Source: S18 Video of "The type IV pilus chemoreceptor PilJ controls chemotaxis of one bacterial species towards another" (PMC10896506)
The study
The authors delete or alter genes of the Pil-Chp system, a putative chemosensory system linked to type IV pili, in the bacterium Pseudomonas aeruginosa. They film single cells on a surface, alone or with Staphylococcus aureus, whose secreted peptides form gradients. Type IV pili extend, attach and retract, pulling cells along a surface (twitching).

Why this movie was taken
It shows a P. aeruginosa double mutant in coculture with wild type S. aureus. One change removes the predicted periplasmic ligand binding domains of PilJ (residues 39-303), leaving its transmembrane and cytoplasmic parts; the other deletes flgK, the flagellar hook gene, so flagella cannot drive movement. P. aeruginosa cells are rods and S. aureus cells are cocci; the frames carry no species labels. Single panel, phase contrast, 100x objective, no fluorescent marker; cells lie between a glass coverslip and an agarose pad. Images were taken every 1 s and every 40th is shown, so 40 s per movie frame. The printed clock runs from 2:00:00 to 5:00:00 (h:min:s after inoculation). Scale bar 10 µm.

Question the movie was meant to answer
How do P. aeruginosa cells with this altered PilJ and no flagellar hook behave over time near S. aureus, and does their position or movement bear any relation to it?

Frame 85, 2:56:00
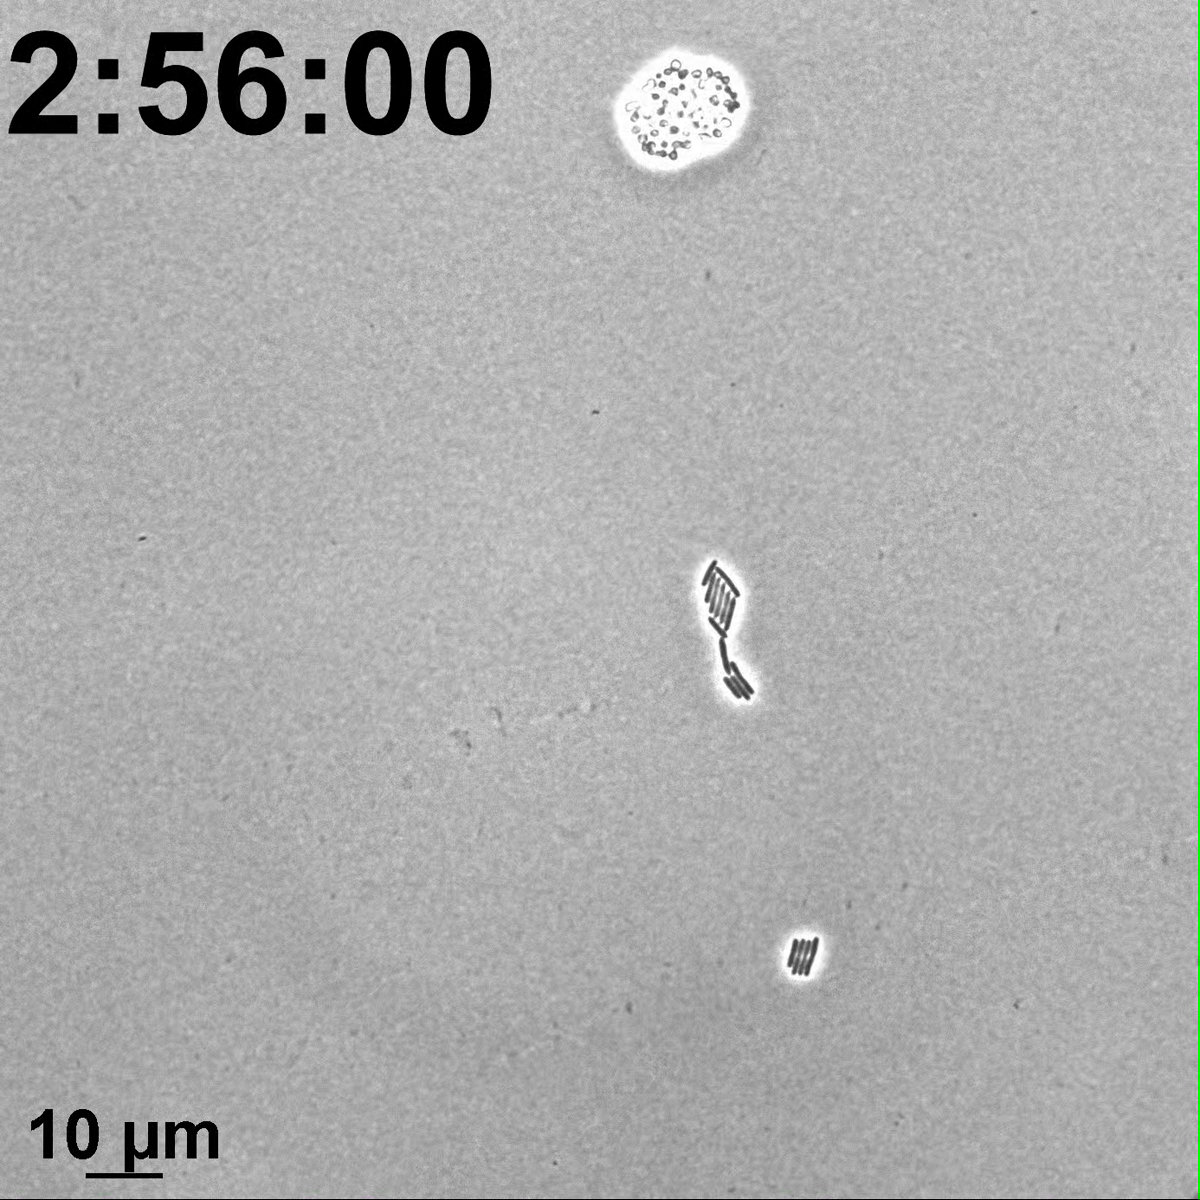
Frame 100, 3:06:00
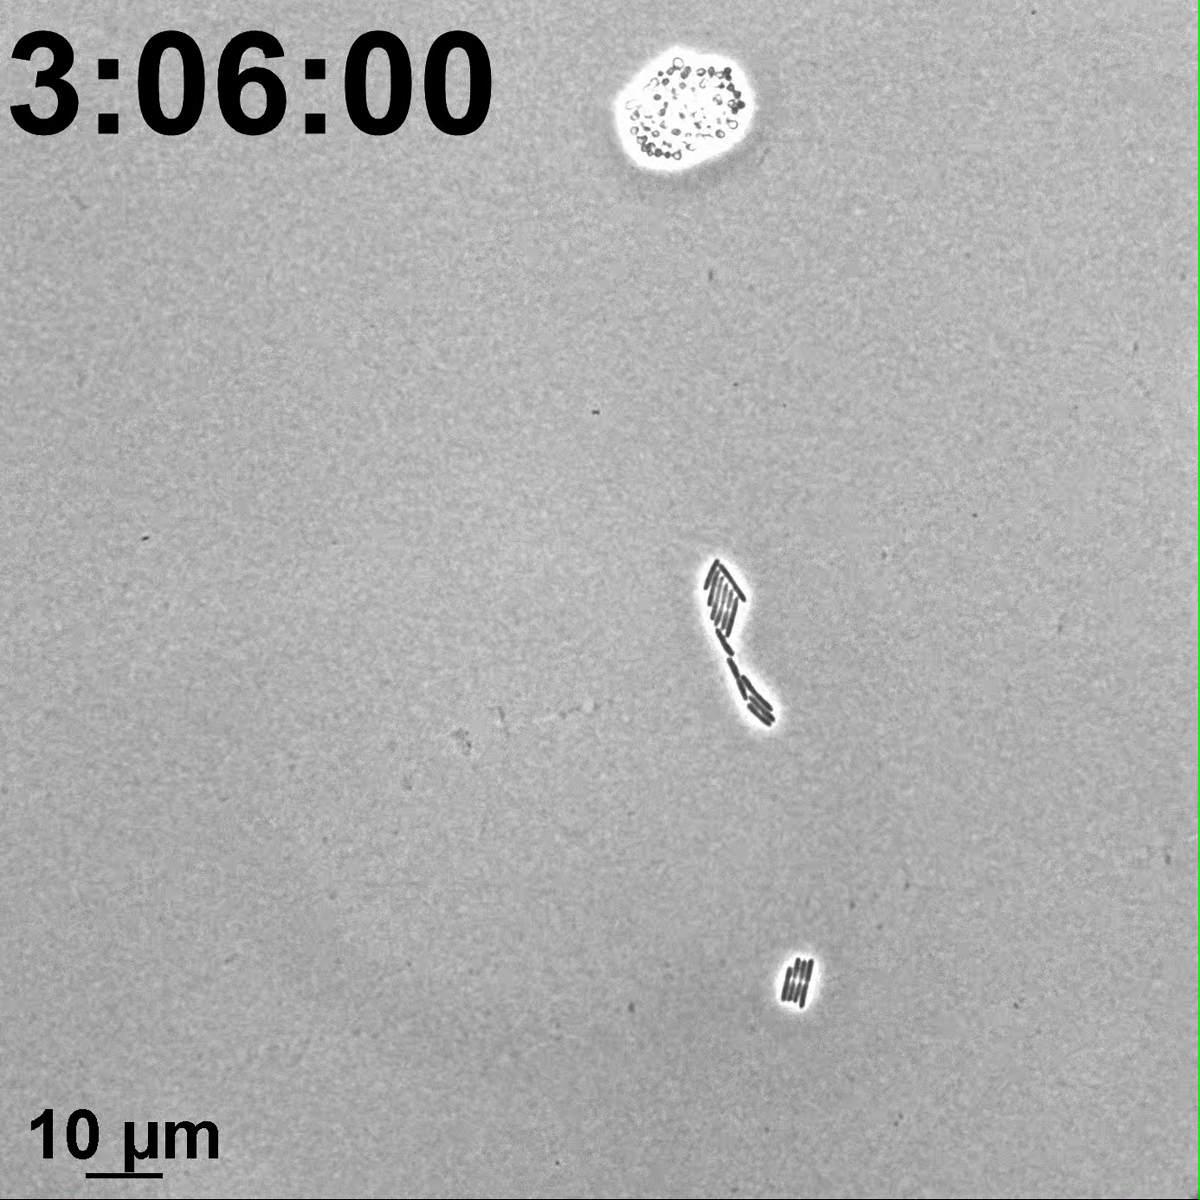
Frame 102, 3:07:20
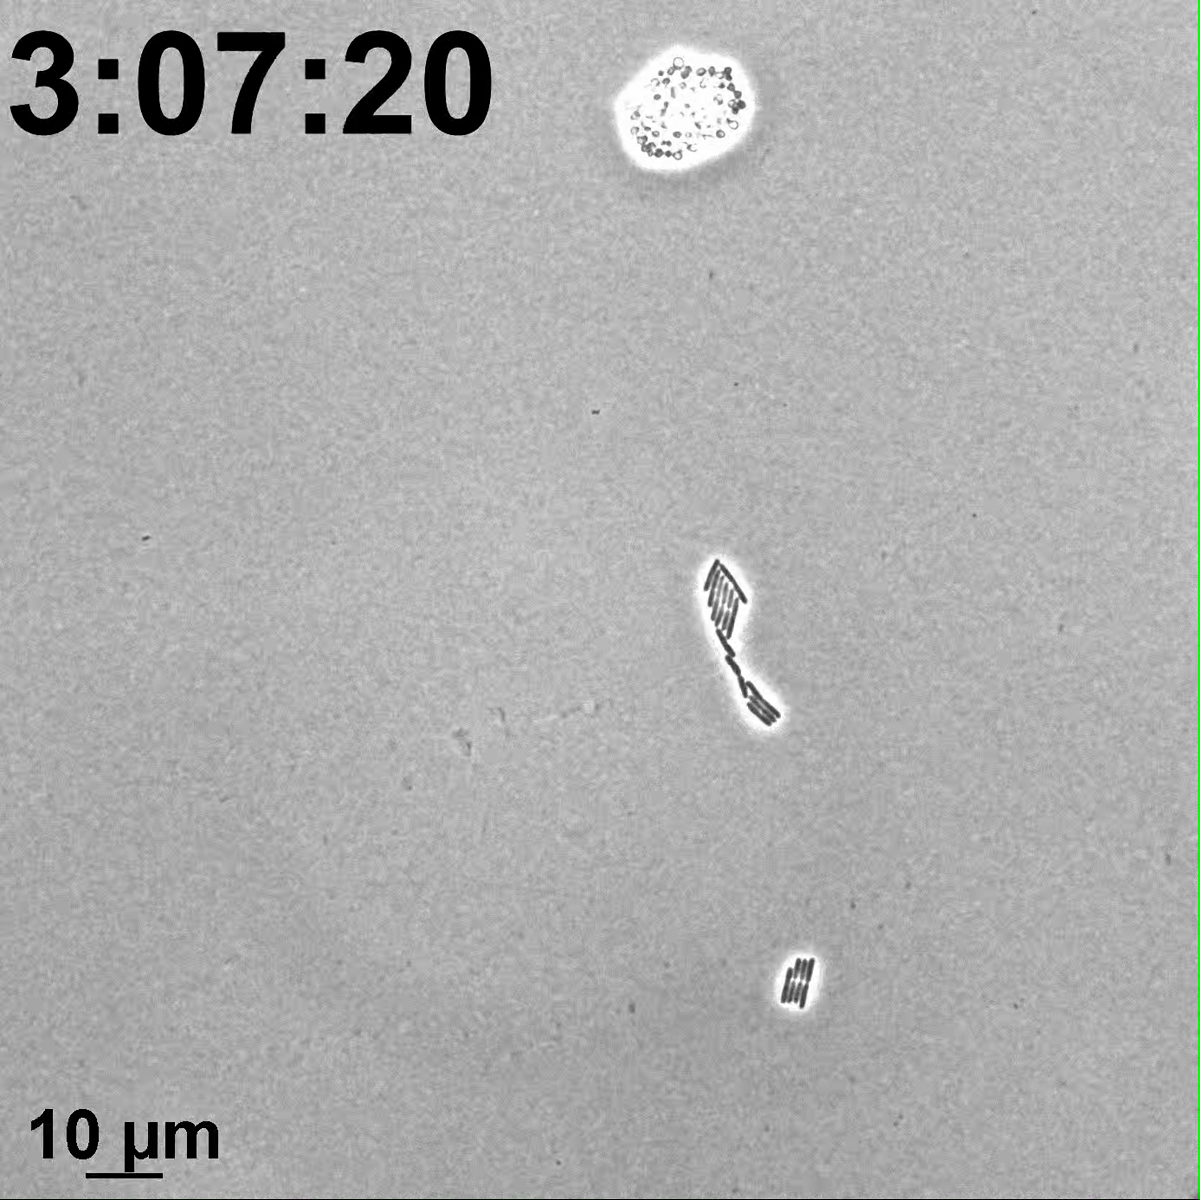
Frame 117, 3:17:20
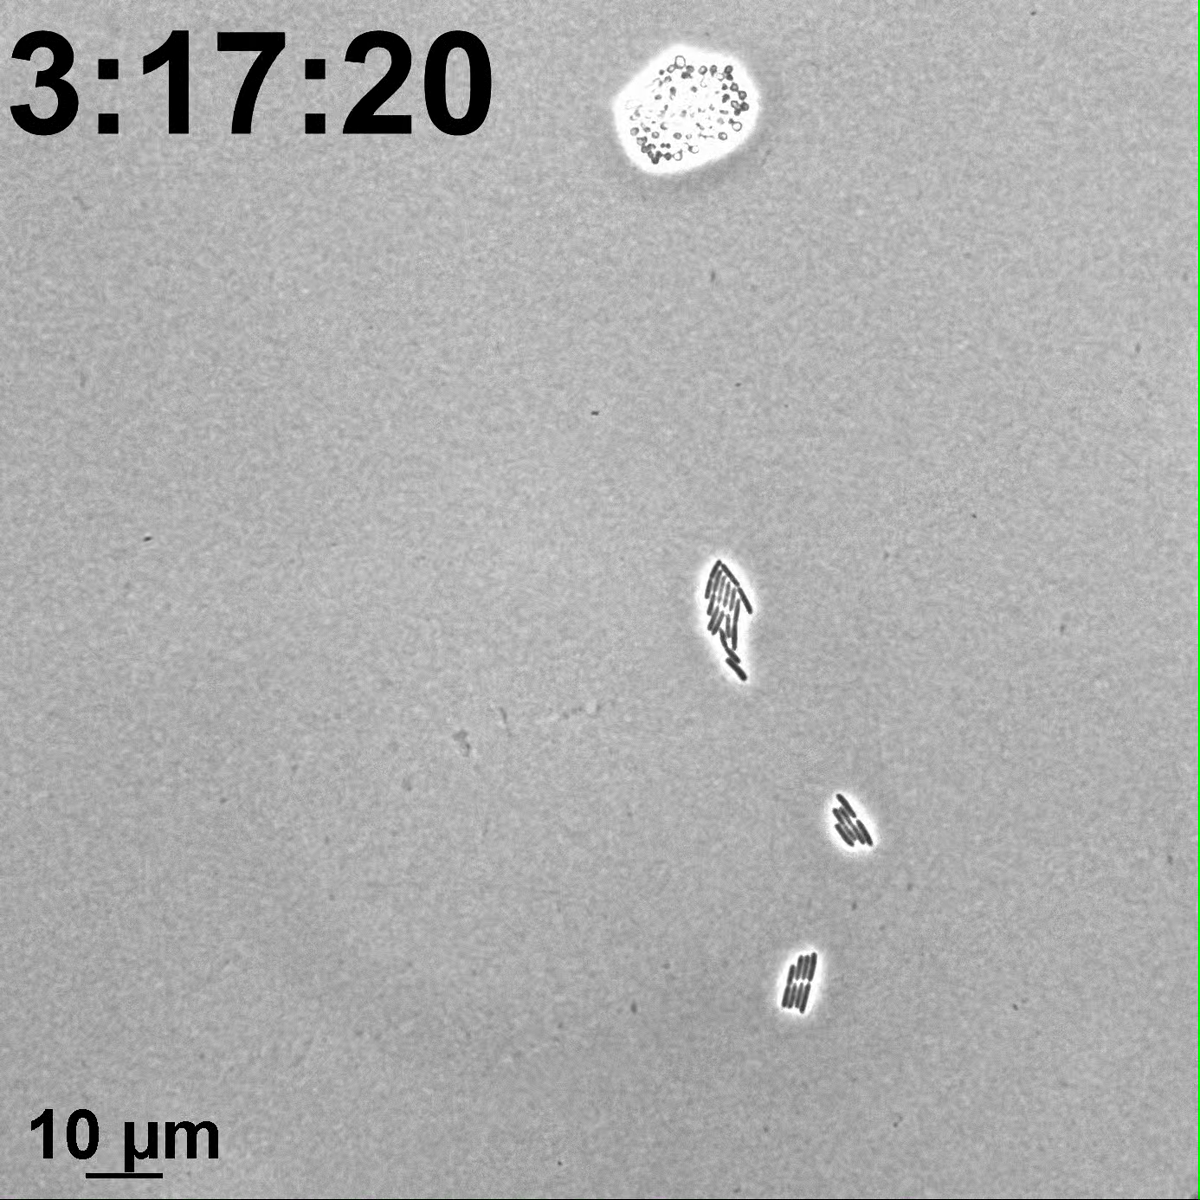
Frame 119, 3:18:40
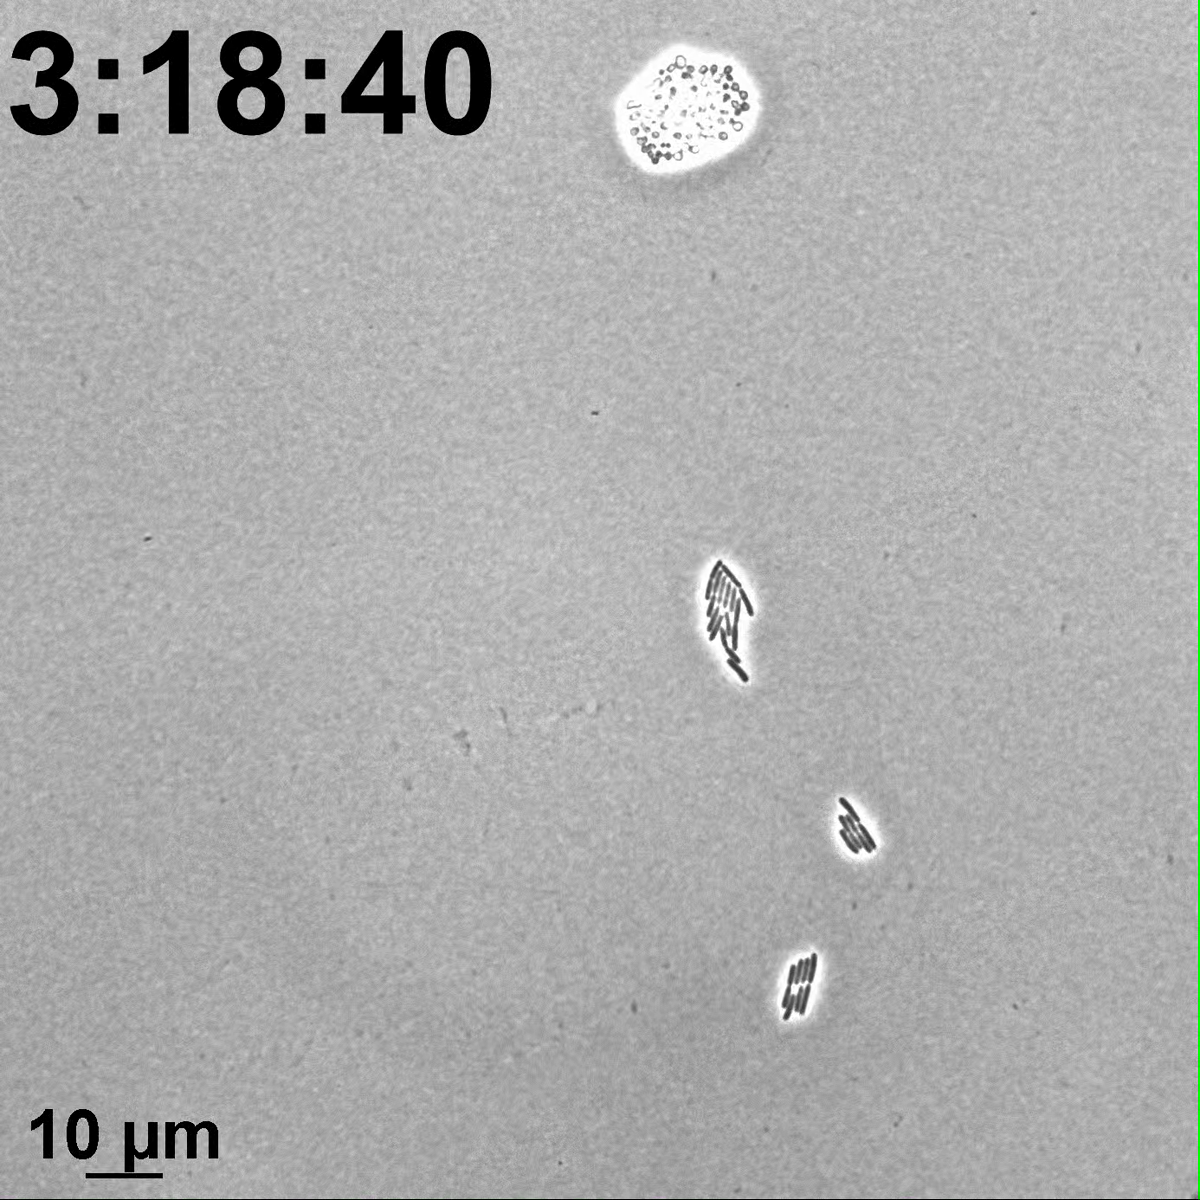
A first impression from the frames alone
Raft fission follows in-register division: rafts become two tiers, then part. Seen: after detaching with about four rods, the first raft shows a bright gap across its middle, aligned from rod to rod (frames 85-119), so it becomes two end-to-end tiers. It then slides into a chain and parts into a moving front half and a still rear half by frame 131. The second raft also becomes two end-to-end bundles with a thin hinge (frames 147-170), then stretches and separates by about frame 187. The sideways raft is two-tiered at frame 170 and divided into two groups by frame 185. Inference: near-synchronous division of sisters gives each tier its own outward-facing poles. Pili at those opposite poles could pull the tiers apart, so the cell cycle, not an external cue, may set when rafts split and how large they stay. The notes invoke opposed pulls and probable divisions but do not connect splitting to the division plane.

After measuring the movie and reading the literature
Two-row bacterial rafts do not split row from row
Small moving rafts of Pseudomonas can become two end-to-end rows when side-by-side cells divide almost together, but in none of the four rafts followed did the later break cleanly part one row from the other, because cells often slid past each other first.

What sets the time and force of a raft split is untested here: that needs 1 s lineages with pole age, labelled pili, or blocked division. What can be tested is where rafts break.

The first reader saw something real. The first raft settles as four rods side by side. From about frame 90 a gap opens in the middle of three rods, the leftmost follows by about 116, and by 117 the raft is two rows of four. At 119 rods begin to slide; the raft becomes a chain and breaks 4|4 at 130-131. A six-rod raft has two rows of three at 170 and is in two groups by 185. The second raft is looser: a bundle pulls away with a tail while the rest joins neighbours.

If rows of sisters pull apart, each fragment should be one row. That held in 0 of 4 rafts followed. In raft 1 a short upper rod ends in the lower half and a long lower rod in the upper; 2 of 4 sister pairs are separated, against 2.3 expected by chance (40 s steps leave some doubt, and sisterhood is inferred from alignment). In the sideways raft one rear rod slides into the front row and the break is 2|4. Raft 2 never had clean rows. The nearest to the idea is an S16 raft of 4+4 whose right row leaves but for one rod.

Two rows do not compel a split: two such rafts folded into broader stacks, and an S17 raft stayed whole and many-tiered for about 55 minutes. Timing does not help, since cells double about every 37 minutes.

Some measurements favour a weaker form of the idea. Raft 1 did halve equally, and when a raft hung by one contact, that contact was end-to-end in 29 of 44 splits, against 47% of available bridging contacts. The outlines are imperfect and pole age is unknown; lengthwise sliding in any aligned raft could give the same.

S. aureus is not required, since S16 has none. Nonmotile S9 shed no rafts in nine sampled frames; one movie of another genotype only suggests that motility matters.

The paper says this mutant moves as groups in wide loops; Fig 4 does not show how groups split. The nearest paper opened describes daughters repositioned by polar adhesion in microcolonies. My reading: division builds the two rows in the two rafts where it was watched, and the later break need not follow the row boundary. A bias towards new poles remains possible.

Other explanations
1. Finding's model, sister rows pulling apart from opposite poles at a time set by division. For: raft 1 parts 4|4 about 15-30 frames after its septa; S16 raft loses most of one row; 29/44 end-to-end last contacts. Against: 0 of 4 clean row splits, 2 mergers without a split, 1 long-lived multi-tier raft. Delay is not diagnostic: with doubling near 37 min any split follows some division within about that time. About 10% as a rule; a weaker bias towards new poles about 20%.

2. External cue from S. aureus. Rafts form and part in S16 with no S. aureus, so it is not required; whether it changes the rate was not measured. About 5%.

3. Growth pressure or weak sister cohesion without motility. Nonmotile S9 stayed one cluster until late loosening in the sampled frames; one movie of another genotype, so only suggestive. About 10%.

4. Outline, focus or drift artefact. Gaps, sliding and breaks are visible in raw frames; drift 0.2 px/frame. About 2% for rows and splits; about 15% that a swap in raft 1 is mis-followed at 40 s.

These overlap in part and are not meant to sum to one.

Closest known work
Nearest opened: PMC5856753 (passages read). E. coli and P. aeruginosa stick more strongly at old poles, so daughters elongate towards each other and rapidly reposition after division. Same: division builds pole-to-pole tension and sister rearrangement. Differs: growing microcolonies, no twitching rafts, daughters reposition rather than part. Left as new here: only the description of two-row rafts of a pilJ mutant parting after rods change rows, in a handful of cases.

PMC10896506 (source, passages read): same strain, reports groups moving together; no analysis found of how groups split.

PMC10259483 (passages read): P. aeruginosa divides about every 27 min, and twitching speed sets how far cells of a lineage spread between divisions. No rafts or split planes in the passages read.

PMC10519157 and PMC7330051 (abstracts only): Chp regulators and pilus polarity; simulated twitching rods that cluster and align.

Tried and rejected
Row-by-row assignment of raft 1 was expected to give a clean upper|lower split; it gave one swap each way.

Automatic split list: touching rods often merge in the outlines, and rafts passing near others inflate it. It went partly against my reading (end contacts 29/44 versus 47% available, S16 more than S18). Successive frames are not independent, so no p-value is claimed.

A null of all contacts was replaced by bridging contacts, because only those can part a raft. Division-to-split delay was judged uninformative given the 37 min doubling; no rate of splitting per time since division was measured.

Four searches on rafts, division and splitting, one on PilJ (30) and one on synchrony (38) found no direct report; the search covers titles and abstracts only.

